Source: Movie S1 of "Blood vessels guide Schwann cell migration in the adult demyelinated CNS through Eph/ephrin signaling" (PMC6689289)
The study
The authors ask how Schwann cells, the myelinating glia of peripheral nerves, behave in the adult mouse central nervous system after myelin loss. They inject lysolecithin into the dorsal white matter of the spinal cord to demyelinate it, and graft purified mouse Schwann cells about 4 mm away on the same day.

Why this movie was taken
To watch grafted cells live. Wild-type host, untreated GFP+ Schwann cells (green); host blood vessels labelled with rhodamine-lectin injected into the beating heart (red). About 36 h to 2 days after grafting, the cord was dissected, kept in oxygenated culture and imaged by confocal microscopy. Frames are maximum projections of stacks about 60 µm deep, 15 min apart; total duration is given as 12 h in the methods and 20 h in the results (81 frames at 15 min would be 20 h). Single panel, no clock. Arrowheads mark individual cells to follow. Scale bar 100 µm.

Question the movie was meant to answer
How do the grafted cells behave over time, and how are their positions and movements related, if at all, to the labelled vessels?

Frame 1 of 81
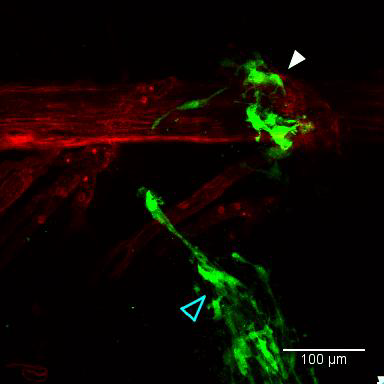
Grafted Schwann cells have been placed in foreign territory, the adult spinal cord. In peripheral nerve they ensheath axons within a basal lamina, and after injury they become motile, elongated repair cells. Other work shows that astrocytes and CNS myelin hinder their migration, whereas the laminin- and fibronectin-rich matrix around vessels could offer a permissive surface. The movie tests whether the cells use such routes. Rhodamine-lectin binds endothelial glycans, so it outlines only vessels the injected lectin reached, and not their basal lamina or perivascular space.

About two days after grafting, the cells are already spread out and polarised. A broad trunk, roughly 80 µm across and perhaps a surface vein, receives thinner branches. One slender bipolar cell lies obliquely over it, while a cluster of broad, ruffled cells, including the white-arrowhead cell, gathers where its labelling weakens. Elsewhere, a dense stream of aligned cells narrows near the empty-arrowhead cell into a thin strand that crosses a branch instead of following it. Its swollen, frilled tip is probably a leading edge. The stream has no clear lectin-labelled vessel beneath it, so it may follow an unlabelled vessel, axons or other cells. Overlap in a projection does not prove contact, and direction of travel is still unknown.

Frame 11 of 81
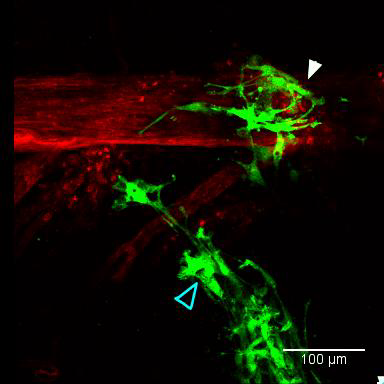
The grafted Schwann cells are exploring and moving in different directions over these 2.5 h. The strand's tip opens into a branched fan and its cell body advances about 20 µm away from the stream, supporting the leading-edge reading. It crosses the branch without turning along it, and a second cell or process extends behind it on the same line. That suggests a shared track, either unlabelled matrix or the leading cell itself.

A cell at the stream's edge, beside the empty arrowhead, spreads a ruffled sheet sideways out of the stream, probably an actin-driven lamellipodium. Around the white arrowhead, cells lengthen and curve around a rounded, weakly lectin-labelled structure, perhaps a vessel turning in depth; this is the closest vessel-associated arrangement so far, but still a projection. The bipolar cell's body hardly moves while its processes lengthen along the trunk.

More round lectin-positive bodies appear near the branch root, possibly phagocytes that took up lectin, though a focus shift could also expose them.

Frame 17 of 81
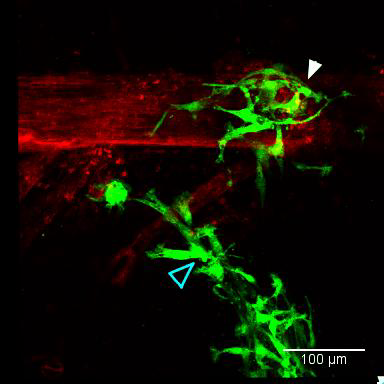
The strand's leading cell breaks from its followers: over 1.5 h its body advances about 25 µm toward the lectin-positive round bodies, then draws in its fan and rounds up, trailing a thin tail. This could be a contractile pause after the rear releases, repulsion by something it met, or rounding before division; the next frames should tell. Behind it, a follower pushes a forked tip across the branch on the same line, strengthening the shared-track idea. Another cell now overlaps the branch with a broad process, a possible vessel contact.

The stream-edge cell converts its ruffled sheet into polarity: the sheet first splits into prongs, and one survives as a process about 50 µm long with a small fan at its tip. Competition between protrusions for actin growth and adhesion probably selects the winner.

The white-arrowhead cells still curve around the rounded structure, now almost enclosing it in projection, while neighbours send processes past the trunk's edge. The bipolar cell's body still makes little headway.

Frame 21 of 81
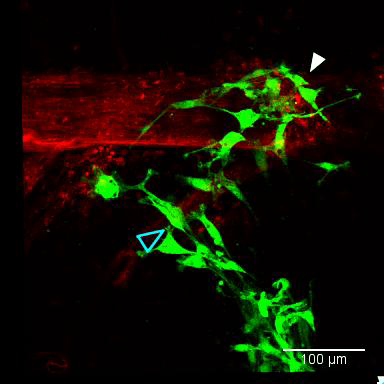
The grafted Schwann cells are turning exploration into net movement. The stream-edge cell shows the sequence: its selected process holds while side prongs sprout, then within about 30 min its bulk shifts some 30 µm into that process, leaving a thin tail in the stream. This is two-step migration, protrusion first and then body translocation; in Schwann cells crawling on endothelial tubules, the rear contraction needs actomyosin (PMC4553238). The first follower, toward which the empty arrowhead now moves, does the same, its body bulging onto the branch while one arm of its apparent fork reaches the rounded leader, strengthening the shared-track idea. The leader stays round but keeps creeping forward without dividing, making mitosis less likely.

The branch-overlapping cell moves about 35 µm toward the trunk, oblique to the branch but largely over its margin: a possible vessel-associated displacement, though not cleanly along the axis. A thin process from a trunk-edge cell seems to touch it; the process then retracts and the cell briefly rounds before repolarising off the vessel's axis. That order suggests contact repulsion, though depth could mislead.

The white-arrowhead ring opens as its cells compact and separate, so the enclosure was transient.

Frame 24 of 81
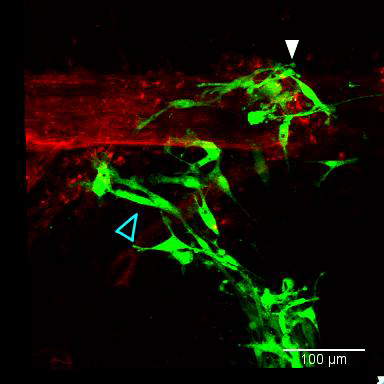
The grafted Schwann cells stay in touch while advancing, but break links where tension probably exceeds adhesion. What looked like one forked follower resolves into two near-parallel strands that both reach the leader in projection as their bodies slide forward; the empty arrowhead tracks the lower strand, which is probably a cell of its own. The leader is not visibly driven off: it puts out a new fan toward the lectin-positive round bodies by the trunk. That fits a contractile pause rather than mitosis, and shows that apparent touch need not repel.

The trunk-edge cell does the opposite. A tether to its neighbour over the trunk thins for about 30 min, then parts; its body has shifted some 25–30 µm and it curls, spreading a thin sheet over the trunk's edge, while the neighbour rounds. Rear release with recoil is likely, contact repulsion an alternative. The sheet may be sampling the vessel surface, though depth is unresolved.

The stream-edge cell pauses after its slide, its thin tip probing the branch's edge. White-arrowhead cells stretch again around the rounded structure, so that arrangement keeps remodelling.

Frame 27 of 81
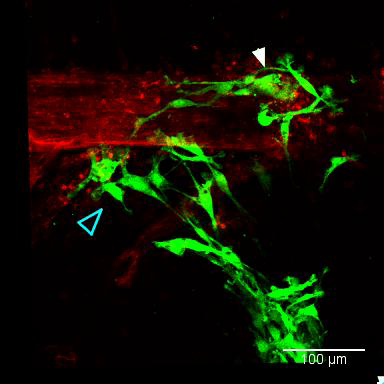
The Schwann cells convert tension into forward jumps. The lower of the two strands reaching the leader is confirmed as a separate cell, the one the empty arrowhead tracks: its rear breaks free within 15 min and it recoils from about 50 to 30 µm beside the leader, keeping a hooked tail. The stream-edge cell withdraws its tip from the branch.

The leader respreads without dividing, advancing fingers among the lectin-positive round bodies; it could be gripping matrix or handling debris. The other strand cell slides about 40 µm in 30 min, then stops and spreads several processes. A neighbour over the branch also turns multipolar, and thin tethers still join these cells.

Vessel-parallel behaviour is growing: the trunk-edge cell uncurls along the trunk's edge, and processes from the white-arrowhead cluster extend some 40 µm along its axis. This suggests guidance by the vessel surface, though the projection cannot prove adhesion.

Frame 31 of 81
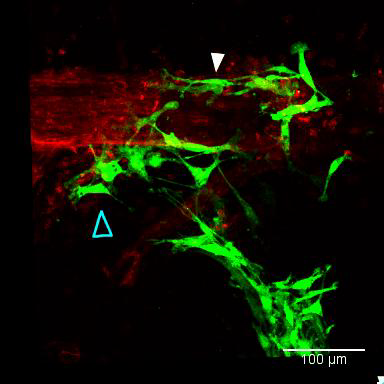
The grafted Schwann cells gather along the trunk vessel, and some now travel with it. The white-arrowhead cell leaves its cluster and slides roughly 50 µm along the trunk's axis in an hour, stretched thin along the margin: the strongest sign yet of vessel-guided movement, though depth is unresolved. The trunk-edge cell narrows its ruffled front into a process that reaches the bipolar cell without visible repulsion, while its body flattens along the edge. The bipolar cell has lost its process toward the cluster, leaving its body as a blunt rear.

Strand cells also converge. One frees a thick tail after about 30 min and draws up to the edge, leaving fine threads behind, probably retraction fibres. The multipolar cell pulls about 30 µm toward the trunk as its rear thins. The empty-arrowhead cell repolarises, spreading a broad front roughly parallel to the trunk.

Yet one spindle-shaped cell moves about 45 µm away, drawing out a thin tether, so attraction to the vessel is not universal; contact with neighbours may have sent it off.

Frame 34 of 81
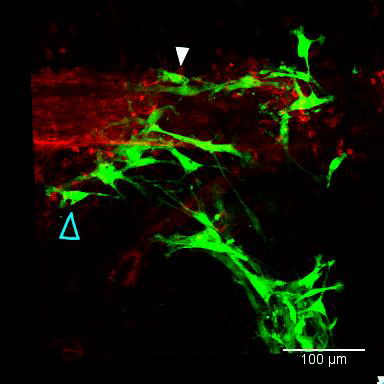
The Schwann cells' vessel-aligned travel persists and now involves more cells. The white-arrowhead cell slides another 45–50 µm along the trunk's margin in 45 min and shortens as its rear catches up; a dimmer, probably deeper, cell follows about 30 µm on the same line. Sustained direction suggests a guiding surface, perhaps perivascular matrix, and in cut peripheral nerve Schwann cells do use vessels as tracks (PMC4553238); here the projection cannot prove adhesion.

The empty-arrowhead cell converts its broad front into a spindle, its body advancing about 20–25 µm in the same direction beside the trunk, with a forked front among lectin-positive bodies and a thin tail behind.

The bipolar cell regains a link to the cluster from the other side: a side process of the passing white-arrowhead cell, already reaching out over the trunk, meets its blunt end, holds for at least 15 min, then fades while that end shrinks to a hook. Meanwhile the trunk-edge cell's body backs away from the bipolar cell, stretching the process between them, so that contact does not fix its polarity.

Beyond the cluster, another cell slides about 30 µm into its fan-tipped process, off the trunk: vessel alignment is common but not obligatory.

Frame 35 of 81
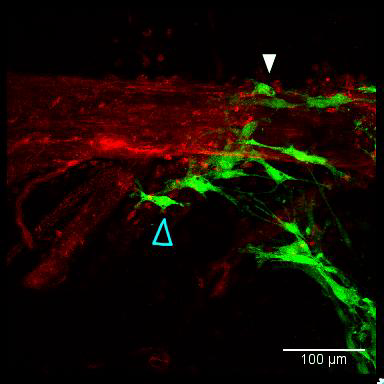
The grafted Schwann cells have barely moved relative to the vessels; the field was re-centred by about 110 µm, so their apparent jump is not migration. The newly exposed tissue shows what lies ahead. The trunk continues, strongly lectin-labelled, and receives at least two more branches, none with GFP+ cells on it. Within this field and depth, the two arrowhead cells are therefore at the leading edge of the advance along the trunk.

The empty-arrowhead cell prepares its next step: its body shifts no more than about 5 µm, but its long tail shortens by some 25 µm while its forked front sends thin prongs toward the root of the nearest branch. Rear release with front probing fits the two-step cycle, and the cell may soon have to choose between trunk and branch. The white-arrowhead cell pauses, so vessel-parallel travel is intermittent. The trunk-edge cell lengthens about 15–20 µm at the end away from this advance, so the vessel's axis does not impose one direction.

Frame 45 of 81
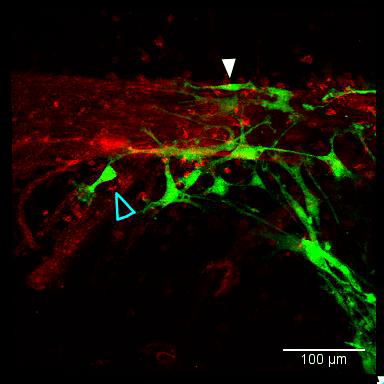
The grafted Schwann cells now feed onto the trunk as a relay and spread along it. Over 2.5 h, two spindle-shaped cells leave the stream in succession along the fine tethers laid by earlier cells; the first travels about 100 µm and others line up behind. This strongly supports a shared track, either the cell threads or the matrix beneath them.

At the trunk's edge one arriving cell turns to lie along the vessel, while an earlier arrival from the strand flattens into a long process over the lectin-bright margin. The white-arrowhead cell stays nearly still for over an hour, then stretches into a spindle and slides about 30 µm along its margin. Such alignment suggests vessel guidance, though depth is unresolved.

The empty-arrowhead cell advances about 75 µm, mostly early, then tries both routes: it sprouts arms and loses its rear one, leaving a thin process to the trunk and a thick, frilled one overlapping the nearest branch. The trunk-edge cell moves about 40 µm the opposite way, drawing out a tether along the vessel, so the vessel offers an axis rather than a direction.

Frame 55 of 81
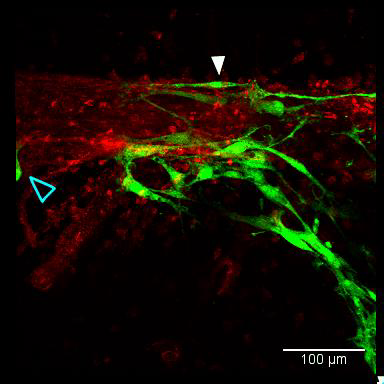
The grafted Schwann cells keep filling the trunk's margin while the front cell leaves it. The empty-arrowhead cell abandons both routes it was testing: it drops its trunk process, slides about 100 µm across the branch roots and gap, then bends back toward the trunk's side as it leaves the field. Vessels are therefore not its only usable substrate; unlabelled matrix may carry it between them.

The white-arrowhead cell and its dimmer companion become long spindles along the trunk's axis. Its front process lengthens by about 75 µm while its body gains only 20 µm, so probing outpaces body translocation. Behind them, a process from beyond the field extends along the same margin.

The relay continues: cells crowd beneath the trunk's edge, and a cell leaves the stream's tip as a spindle, moving about 45 µm in 30 min. The trunk-edge cell reverses, sliding about 35 µm back along the tether it drew out, so threads may work as tracks and direction along the vessel is not fixed. Two neighbours bridge to the trunk's edge, enclosing a lectin-poor space for over an hour, perhaps an unlabelled obstacle or simply a gap.

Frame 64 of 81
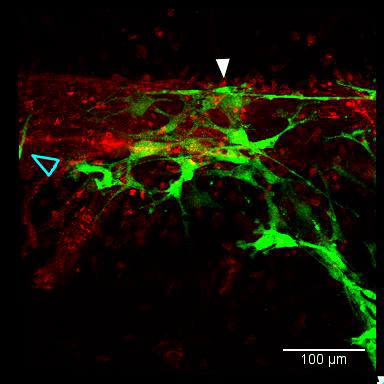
The grafted Schwann cells are turning the trunk's margins into a network, and at least one of them divides there. The spindle that left the stream rounds within 15 min into a smooth sphere about 20 µm across; it stays round for at least 15 min, turns oval, then shows a sharp cleft between two lobes 45 min after it was first round. Half an hour later two bodies lie apart, one joining the cells under the trunk's edge, the other elongating toward the stream. That sequence is mitotic rounding and cytokinesis, though chromosomes are not labelled. The stream's tip recoils about 30 µm as the cell cleaves, before the lower daughter extends to it, so that daughter's touch is unlikely to be the trigger; release from a dim cell just ahead could be.

Along the trunk, the dimmer companion overtakes the nearly stationary white-arrowhead cell by sliding about 50 µm, and a follower also gains about 50 µm. The white-arrowhead cell draws back its long front, showing that probing is reversible. Dim cells and processes now span the trunk in projection, linking both margins.

A neighbour of the lectin-poor space advances about 40 µm as a hooked, frilled cell toward the branch root. At the field's edge, the empty-arrowhead cell's visible part now overlaps the trunk, supporting its turn back.

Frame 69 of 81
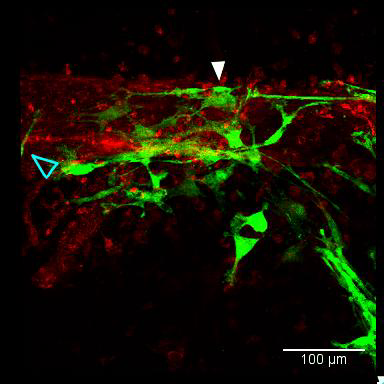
The grafted Schwann cells are breaking old links as they disperse. At the stream's tip, the strand left by the lower daughter shortens into the tip, so where that daughter ends up is unclear; the front splits into frilled prongs, and within about 15 min a bright two-bodied unit detaches from the stream. Its bodies then draw apart, joined by bridges around a small gap. I saw no mitotic rounding in it, so two adherent cells pulling apart is likelier than division. The unit overlaps the weakly labelled lower end of the branch the first strand crossed, and its lower cell sends a process onto that branch's forked tip, away from the trunk; a small vessel may be guiding it, though depth is unresolved.

The hooked cell straightens, drops its arm toward the branch root and becomes a teardrop along the trunk's edge, choosing trunk over branch. The dim companion gains about 30 µm on the trunk while the white-arrowhead cell barely moves and loses its apparent link to the follower's process. Another cell slides about 25 µm backwards into its long arm, so direction stays individual.

The ring around the lectin-poor space collapses late, with processes entering it; that makes an impassable obstacle less likely than a gap.

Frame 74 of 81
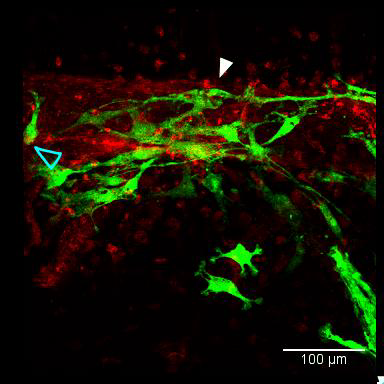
The grafted Schwann cells complete one separation while others close ranks along the trunk. The lower of the two detached cells pulls away from the trunk and its partner trails it, each moving about 45–55 µm; their link thins to a thread and parts after roughly an hour. For most of that hour both overlap the weakly labelled branch and its forked tip more than their surroundings would predict, and they move down its length, so this trip too may be vessel-guided, outward instead of toward the trunk; depth is unresolved. Both then sprout frilled prongs, and the lower turns into a spindle across its former path. Losing a contact probably frees them to repolarise, now off the branch's axis.

Below the trunk, the cells around the collapsed ring bunch up, then stretch into near-parallel processes toward the branch root. The teardrop cell slides about 30 µm the same way and fans out, while the dim companion gains a similar distance on the trunk. The white-arrowhead cell stays put but regains its apparent link behind. The empty-arrowhead cell's body re-enters over the trunk, confirming its turn back, yet it lies across the vessel's axis. A new spindle advances along the tether from the stream, so recruitment continues.

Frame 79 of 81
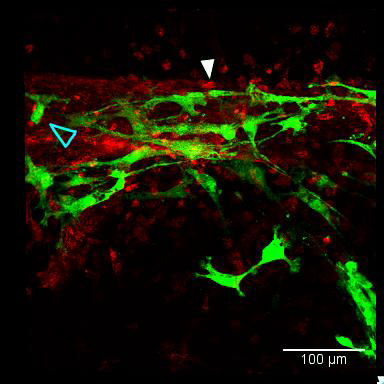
The grafted Schwann cells re-establish contacts they had broken, while single cells keep joining the trunk. The detached pair's separation proves temporary: the upper cell sends a process back, and within about 30–45 min the two are joined again in projection. The upper cell then points its frilled front away and moves about 40 µm while the link thins; the lower retracts its opposing process and hardly moves. Contact thus probably sets polarity without immediately breaking adhesion.

A dim, probably deeper, cell withdraws its long tail and slides about 45 µm toward the trunk, while the spindle on the tether gains about 25 µm. Behind it, the stream's tip recoils by a similar distance and becomes blunt, perhaps through lost traction or tension.

The empty-arrowhead cell shifts about 15–20 µm across the trunk, then its front splits into two arms along the vessel's axis, supporting an axis cue without a direction. The white-arrowhead cell makes little headway.

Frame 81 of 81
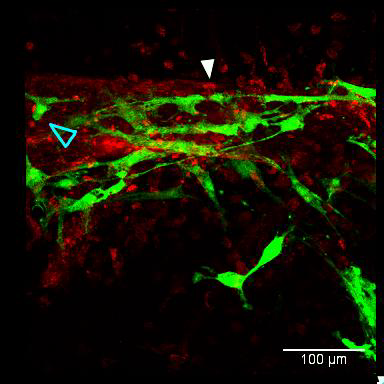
The Schwann cells end the movie still remodelling, with many aligned along the trunk but not fixed there. Away from it, the upper cell of the rejoined pair withdraws its side prong and becomes a spindle within 30 min, its single front facing the tether route and trunk, its rear still linked to its partner. One front has probably outcompeted the other. The partner compacts and lengthens a second process.

A trunk cell draws in the long arm it had sent toward the tether, while the incoming spindle's thin front now appears to meet the trunk. The empty-arrowhead cell shortens across the vessel as one arm grows about 15 µm along it, another sign of axis guidance. Near the branch root, cells push two thin processes over the lectin-labelled branch, while the white-arrowhead cell barely moves.

Overall, the movie supports repeated, reversible association with vessels alongside travel on cell threads or unlabelled matrix. It cannot prove adhesion, or that vessels are required.

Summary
Grafted Schwann cells move by extending several competing protrusions, keeping one, then sliding the cell body into it and releasing the rear, probably by actomyosin contraction, as shown for Schwann cells on endothelial tubules (PMC4553238). Times assume 15 min per frame. At the start, a dense stream ended in a thin strand, and a separate ruffled cluster lay over the trunk vessel. By about 6 h, strand cells had crossed a branch and reached the trunk's edge, several showing the two-step cycle. From about 6.5 to 8.5 h, the white-arrowhead cell slid roughly 100 µm along the trunk's margin, then mostly stalled. From 8.5 to 11 h, stream cells followed one another along fine tethers, while the empty-arrowhead cell probed trunk and branch; it then crossed the gap beyond and turned back. At about 14–15 h, one stream cell rounded, cleaved and gave two bodies. By about 16 h, cells and processes spanned the trunk in projection. A pair then left the stream, moved down a weakly labelled branch away from the trunk, parted and rejoined. By 20 h, many cells lay along the trunk, still remodelling.

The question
The movie answers this partly. The cells are motile, intermittent and individually directed, and many come to lie and move along the trunk vessel. Frames 27–34 show the white-arrowhead cell sliding along its margin; frames 45, 64 and 81 show alignment accumulating. The late pair overlaps a small branch two to four times more than chance placement nearby would give while it travels (68–73), then turns off its axis (74–81). Association is reversible and not obligatory: the first strand crosses a branch (1–24), a spindle backs away from the trunk (27–31), and the empty-arrowhead cell crosses between vessels (45–55). Cells travel both ways, and the trunk-edge cell reverses (35–55), so the vessel seems to supply an axis, not a direction. Projections of about 60 µm cannot prove contact, and one field without perturbation cannot show that vessels are required or attractive.

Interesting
1. Later cells reuse the tethers of earlier ones (frames 35–55, 74–79). Threads or the matrix beneath them could act as tracks, so a few pioneers might open a route. Moderately sure of reuse, unsure of substrate. Test: sparse two-colour grafts, laminin and fibronectin staining, laser-cutting tethers.

2. Contact outcomes vary: a touched cell retracts and rounds (17–21), the leader tolerates touch (24), and a separated pair rejoins, with the upper cell turning its front away (74–81). Contact may set polarity without always breaking adhesion, balancing dispersal and cohesion. Low to moderate confidence, since depth is unresolved. Test: fast volumetric imaging, with N-cadherin or Eph receptor perturbation.

3. Round lectin-positive bodies become more numerous around the vessels: detectable ones roughly double in the first field (1–34) and rise by about a third after re-centring (35–81). They could be phagocytes that took up lectin, responding to graft, injury or culture. The rise is fairly sure, the identity is not: focus drift or lectin leakage could contribute. Test: myeloid reporter hosts, and ungrafted cords imaged identically.

